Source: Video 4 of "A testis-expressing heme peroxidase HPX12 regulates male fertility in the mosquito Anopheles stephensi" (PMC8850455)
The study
The authors inject adult males with double-stranded RNA against HPX12, a heme peroxidase gene expressed in the testis, or against bacterial LacZ as control, and examine the male reproductive organ, the sperm and fertility.

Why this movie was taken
The caption gives only the number. The text cites Videos S2-S4 with the microscopy of the dissected male reproductive organ (testis, accessory glands, ducts), and a figure legend cites Videos S1-S6 with the sperm motility work. For motility, the organ was covered with a coverslip and gently pressed to rupture it and release live sperm into saline, then filmed at room temperature, usually with a 40x objective. It is unsure whether this clip is control or HPX12 dsRNA, and which part of the organ is in view. Single panel, transmitted light, no fluorescent marker; the colour is not a signal. No clock or scale bar; frame interval not stated.

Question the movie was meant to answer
What do the dissected male organ and its sperm look like, and do the sperm move, and how?

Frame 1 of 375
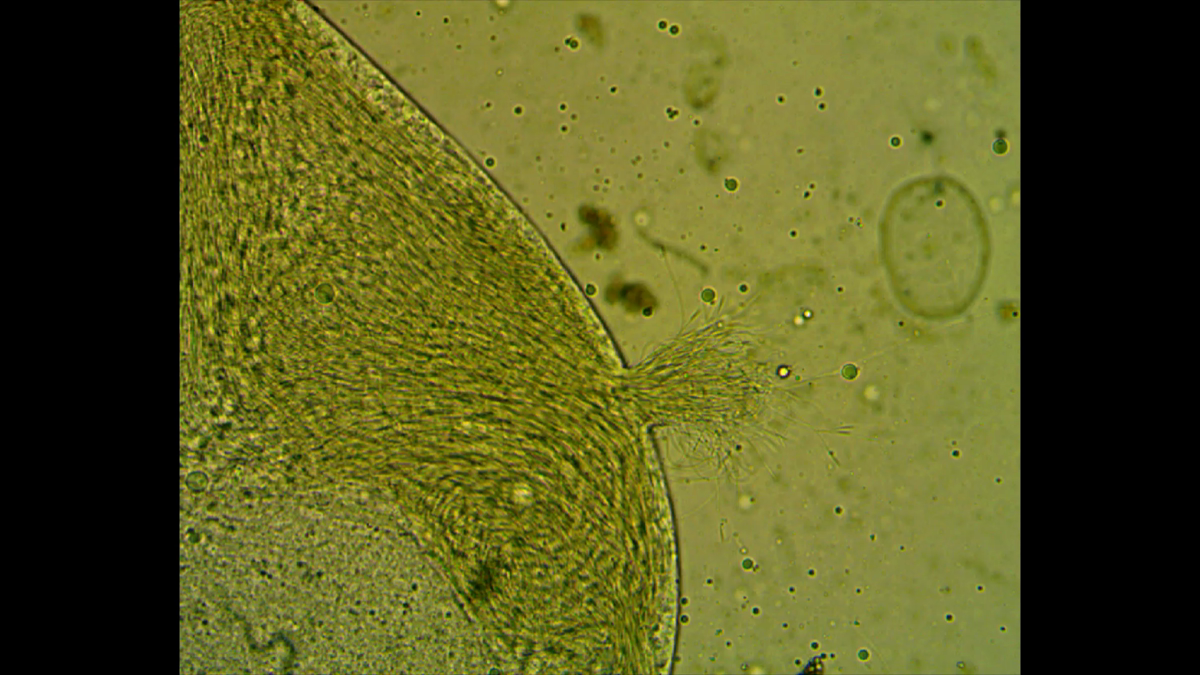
The organ is a sperm-filled part of the male tract, probably the testis and its sperm reservoir, opened so that living sperm can escape into saline. In Anopheles, germ cells mature in cysts inside the testis, elongate into thread-like sperm, and collect at its base before passing down the vas deferens. At mating they leave with accessory gland secretions, and the female stores them. Each sperm is mostly flagellum, whose dynein-driven axoneme beats on ATP and propels the cell. HPX12 is a heme peroxidase expressed in the testis. Such enzymes consume peroxide, so it may protect sperm from oxidative damage, though that role is a guess here. The movie asks whether the sperm are organised and move; whether this male was silenced or control is unknown.

The sperm are densely packed and largely aligned, their bundles curving along the wall and swirling near the opening, so spermatogenesis has produced abundant elongated sperm. The thin sheath, lined by a pale layer, is intact except for one narrow breach. Through it a tuft of sperm protrudes and splays into separate filaments, probably driven out at first by pressure from the coverslip. The paler granular zone deeper inside lacks this alignment and could be younger germ cells or secretion. Beating cannot be judged from one frame.

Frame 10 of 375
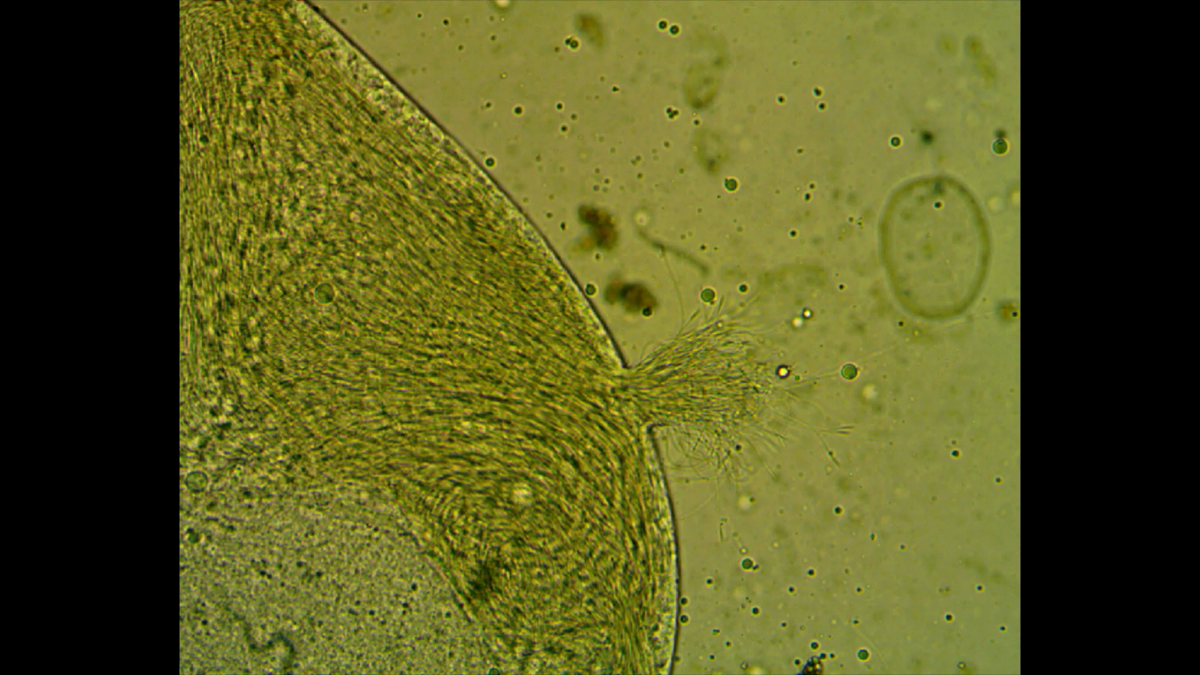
The sperm mass is holding still: over these few frames the tuft does not lengthen, the breach does not widen, and the aligned bundles behind it keep their curves and swirl. The pressure that drove sperm out has therefore probably largely dissipated, with the tightly packed flagella now plugging the opening and the rest of the sheath holding the remainder inside.

The loose filaments along the fringe of the tuft keep their shape as closely as the packed bundles and the granular zone do, so neither beating nor passive flexing is seen. The few thin filaments reaching into the saline stay in place, and no sperm is seen swimming away, while some of the smallest droplets already shift a little in the fluid.

This does not show that the sperm are immotile. The interval is probably only a fraction of a second, and sperm in general are usually quiescent until a signal activates their motility (PMC9934393).

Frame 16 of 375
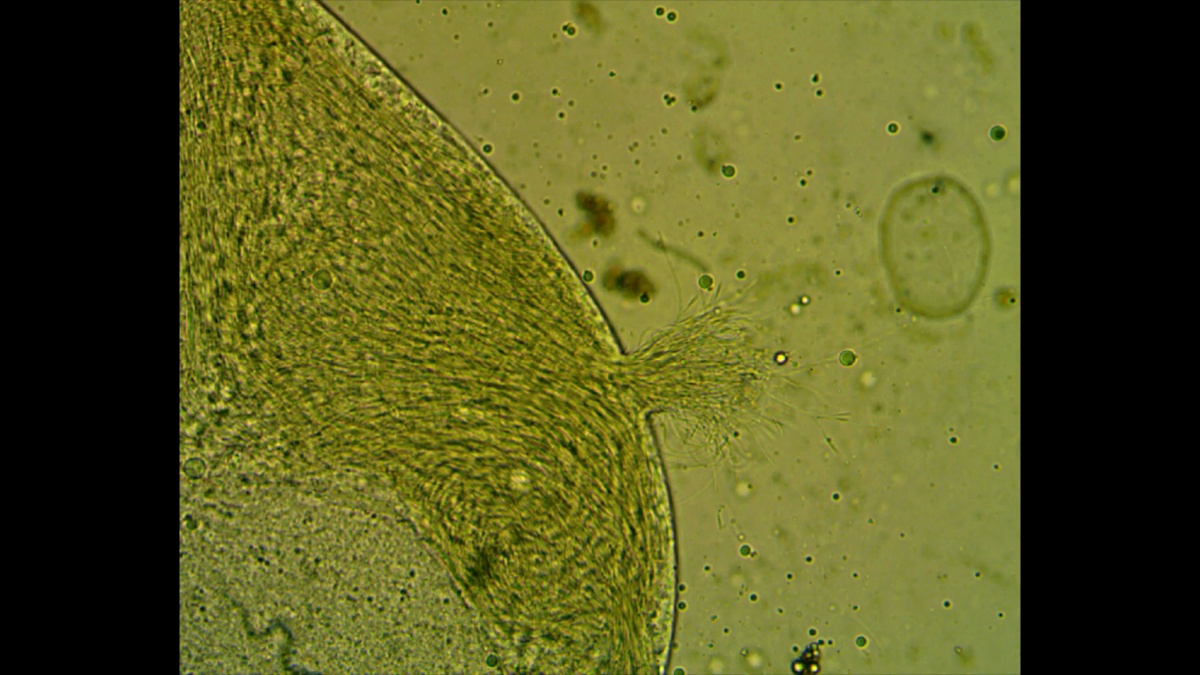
The sperm mass again shows no clear activity of its own. The sheath, the tuft and the droplets in the saline all shift together by the same small amount, so the whole preparation moved under the objective; this is neither contraction of the organ nor sperm flowing out. Relative to the sheath, the breach keeps its width and the tuft its length, which supports the earlier idea that outflow has stalled, with packed flagella probably plugging the gap.

The aligned bundles keep their curves and swirl, with no wave travelling along them. Strongly beating neighbours might be expected to produce visible rippling, so the packed sperm are probably quiescent or too tightly confined to bend much. At the fringe, fine detail differs slightly once the shift is allowed for, but bundles and granular zone differ too, so movement or focus may explain it and no beating is shown; no sperm leaves the tuft. This short interval cannot separate dormant sperm from impaired ones, or point to either treatment.

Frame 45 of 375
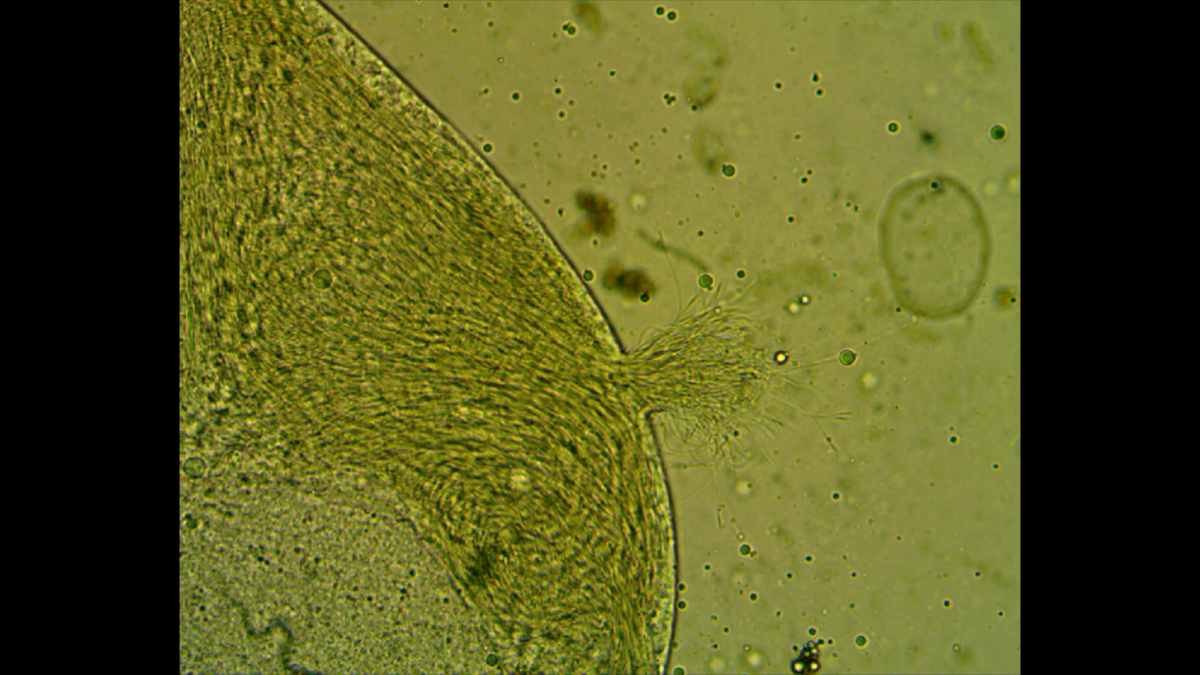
The sperm stay in place over this longer stretch, with no sign of renewed outflow: the breach does not widen, the tuft does not lengthen, and the same bundles curve toward the opening. With the preparation now steady, this agrees with pressure inside and outside the sheath having nearly balanced.

Inside the sheath, the fine texture of the packed sperm flickers slightly, but the sperm-free granular zone and the sheath itself flicker just as much and in step. A tiny shared drift of the preparation explains this better than flagellar bending, and no wave travels along a bundle. The larger droplets beside the tuft also keep their positions while some of the smallest jiggle, so the saline is fluid but not visibly stirred by the flagella. Free filaments still do not swim. Very weak motion within the mass remains possible, but neither beating nor progressive motility is seen.

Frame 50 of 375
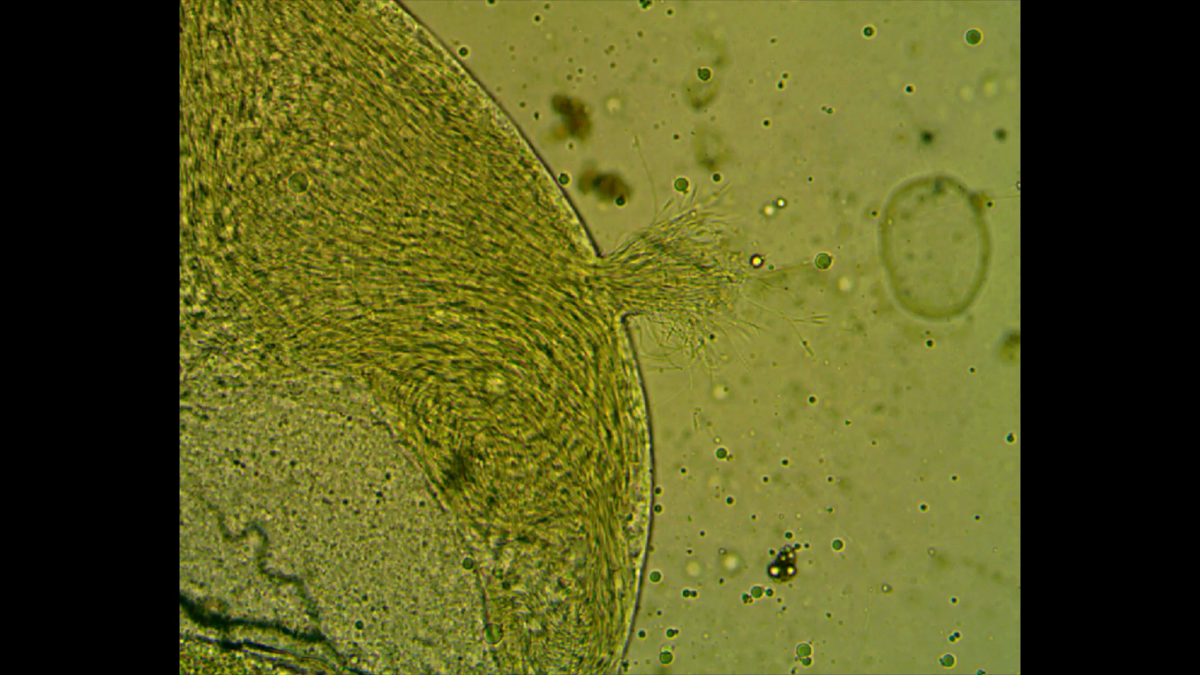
The sperm mass still shows no outflow or swimming. The operator has moved the preparation to bring more of the organ into view, and sheath, tuft and saline droplets travel together. Relative to the sheath, the breach and tuft keep their size and the inner swirls keep their shape, so even this disturbance dislodges no visible sperm from the plug. The brief blurring of the tuft comes from movement or focus, not beating.

The new area shows a wavy, dark thread crossing the pale granular zone and thicker dark strands beyond it. These are probably air-filled tracheae, which would supply oxygen to this tissue. The zone's smooth border with the sperm suggests a separate compartment, perhaps accessory gland, making my earlier germ-cell suggestion less likely but not excluded.

One correction: the thick, short filament near the tuft stayed fixed while the specimen moved, as did the large oval ring, so both are probably dirt in the optics. That filament says nothing about free sperm.

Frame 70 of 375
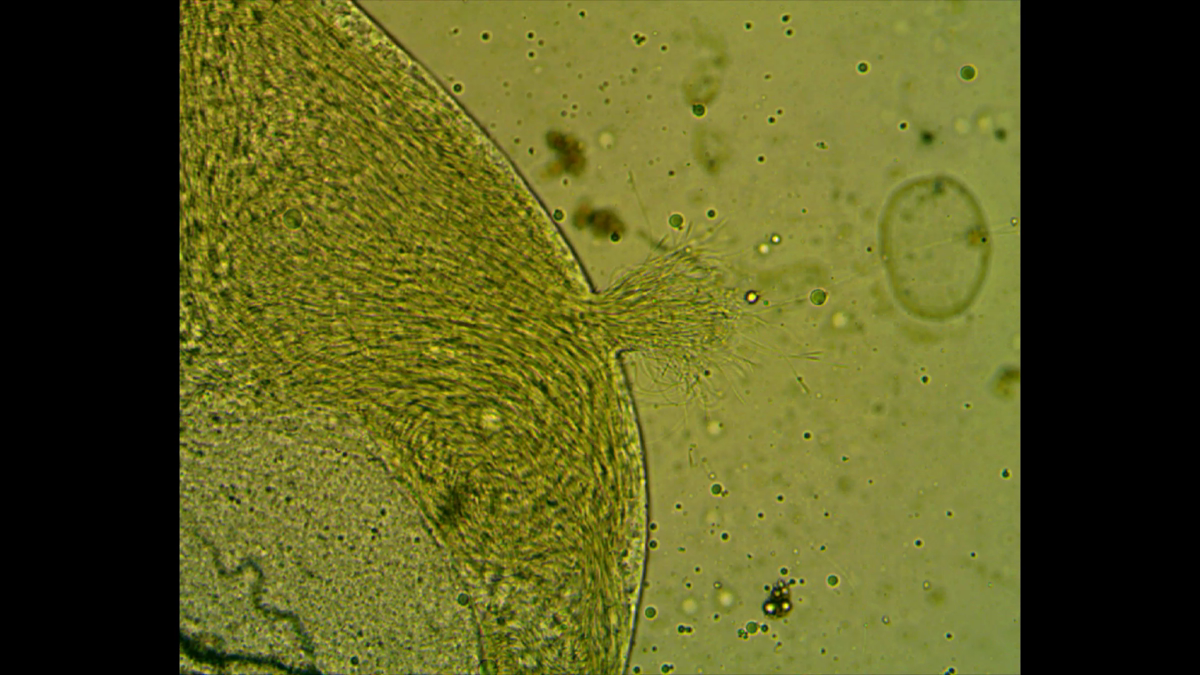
The sperm remain held in place, with no sign of outflow or swimming. The operator moved the preparation early in this interval and began to move it again at the end. The breach, the tuft, the deeper swirls, the probable tracheal thread and the saline droplets all shifted together by about the same amount, so neither the organ nor the sperm drove the movement. Relative to the droplets, the tuft has not advanced, spread or retracted, and the breach is no wider. Further handling without loss of visible sperm strengthens the idea that entangled flagella, still anchored in the packed mass, plug the gap.

The few fine filaments reaching beyond the tuft are probably single flagella. They have more room to bend than the packed ones, yet they keep nearly the same course with no clear wave along them, so crowding alone may not explain the stillness. They could be quiescent, damaged by the rupture or stuck to the glass; the movie does not distinguish these, or control from HPX12 silencing.

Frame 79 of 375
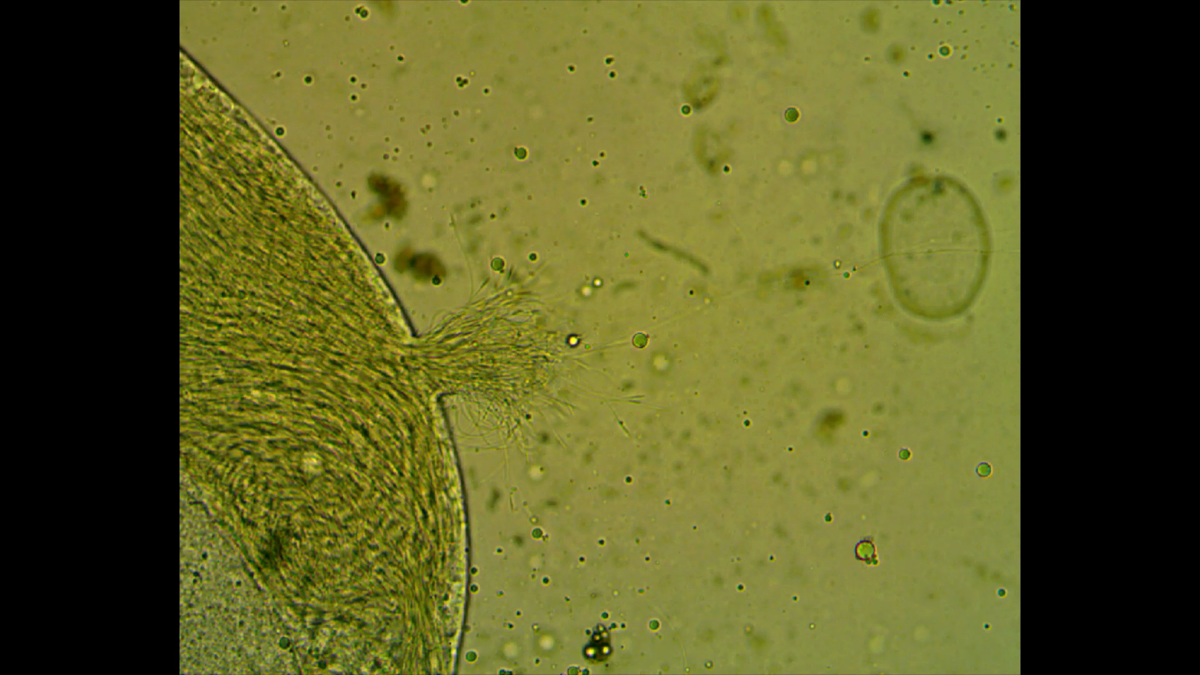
The sperm remain held at the breach, with no outflow and no swimming, while the operator moves the preparation again, this time to show more of the saline beyond the tuft. Sheath, tuft and droplets shift together, and the droplet touching the tuft's tip keeps its distance from the breach. The tuft therefore neither advanced nor was pulled back, and its streaking midway came from the movement, not from beating.

The newly exposed saline contains no visible cloud of dispersed sperm, so few have escaped this far, at least in this focal plane. One very thin, nearly straight thread does run from the tuft far out past the droplets, and it travels with the specimen. It could be an exceptionally long flagellum, several sperm joined end to end, or a strand of secretion drawn out at the rupture; *Anopheles* sperm are known to vary widely in length. No wave passes along it, so it gives no sign of active propulsion.

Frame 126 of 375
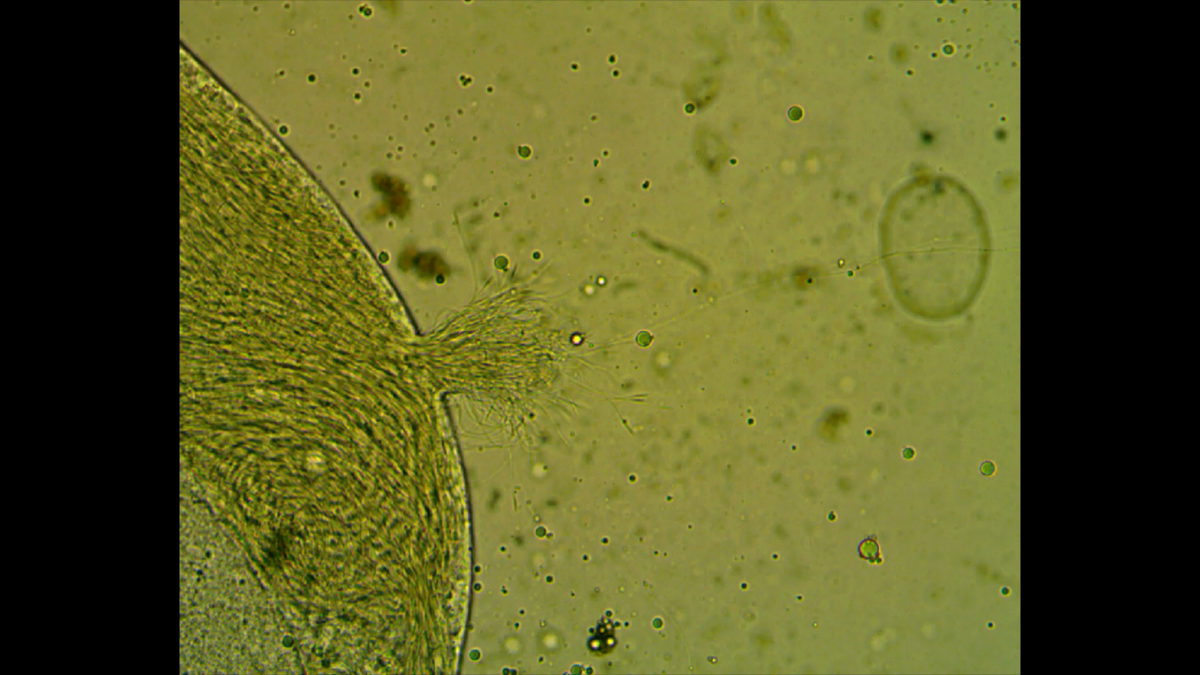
The sperm remain static through the longest interval so far, probably a second or two at ordinary video rates. The sheath, tuft and nearby droplets share only a slight drift, with no outflow: the breach keeps its width and the tuft its reach. The pale spot inside the swirl also keeps its place among the surrounding bundles, so the sperm mass is not circulating. The swirl is a fixed packing pattern, perhaps from how long flagella coil in a confined space, or partly set by flow toward the breach during rupture.

Vigorous beating should have left the free flagella in clearly different shapes over this time. Instead, the splayed filaments and the curled loops beneath the tuft largely keep their courses, with small differences at the fringe no larger than the flicker in fine detail. This makes large-amplitude beating unlikely here, though weak twitching remains possible. Normal quiescence, damage and impaired motility still cannot be separated.

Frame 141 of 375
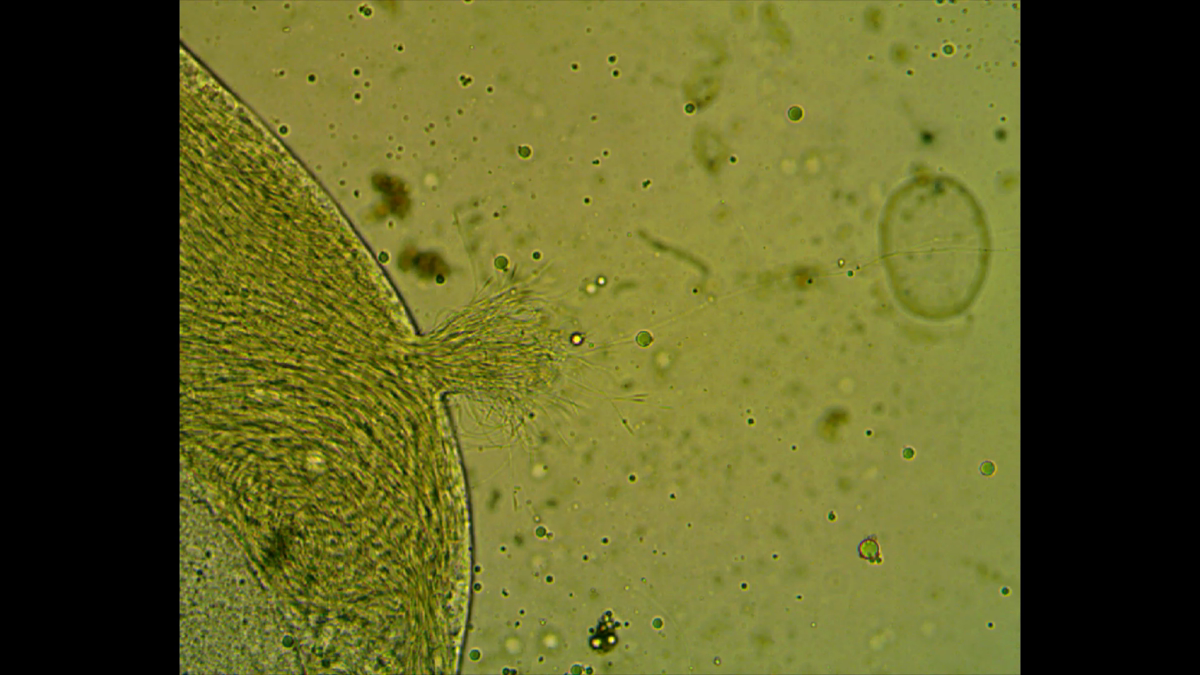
The sperm remain static, with no outflow or swimming over this short interval: the breach, the reach of the tuft and the inner swirls are unchanged, this time without any handling of the preparation.

A few filaments just beyond the tuft end in short, darker, thicker tips, two of them lying side by side. These could be needle-like sperm heads pointing outward with their flagella still held in the mass, although paired flagellar ends are also possible. If they are heads, a beating flagellum should swing or push them, yet they keep their spacing and direction, so even these partly freed sperm show no visible propulsion.

At least one of the smallest saline droplets creeps slightly relative to its larger neighbours, probably by Brownian motion or weak local flow. Not every droplet is therefore stuck to the glass, and the lack of stirring around the tuft becomes somewhat better evidence against vigorous beating. Its cause, quiescence or impairment, stays open.

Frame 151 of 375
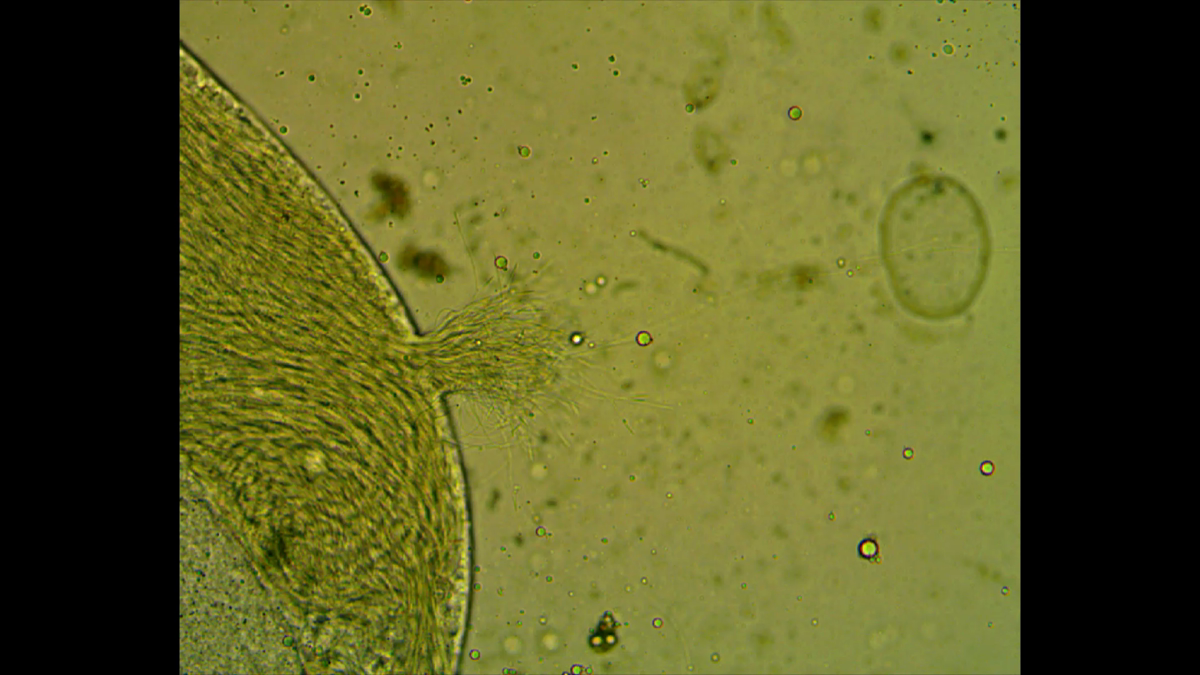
The sperm remain packed and stalled at the breach; what changed is the depth being viewed. The operator focuses away and then most of the way back, so the brief loss of flagellar texture is optical and not a loss of alignment. When detail returns, the breach, the tuft's reach, the swirl and its pale spot are where they were, with no swimming or outflow.

The slightly different plane shows that the tuft is three-dimensional. Filaments beyond it now appear as longer, thinner strands, while the far-reaching thread fades, so flagella splay at several depths in the saline. Some fringe filaments therefore look different only because another stretch of them is in focus, which is no evidence of beating.

The short dark tips beyond the tuft lose contrast at this depth, as either sperm heads or flagellar ends would when slightly out of focus, so their identity is not settled. Quiescence and impairment remain indistinguishable.

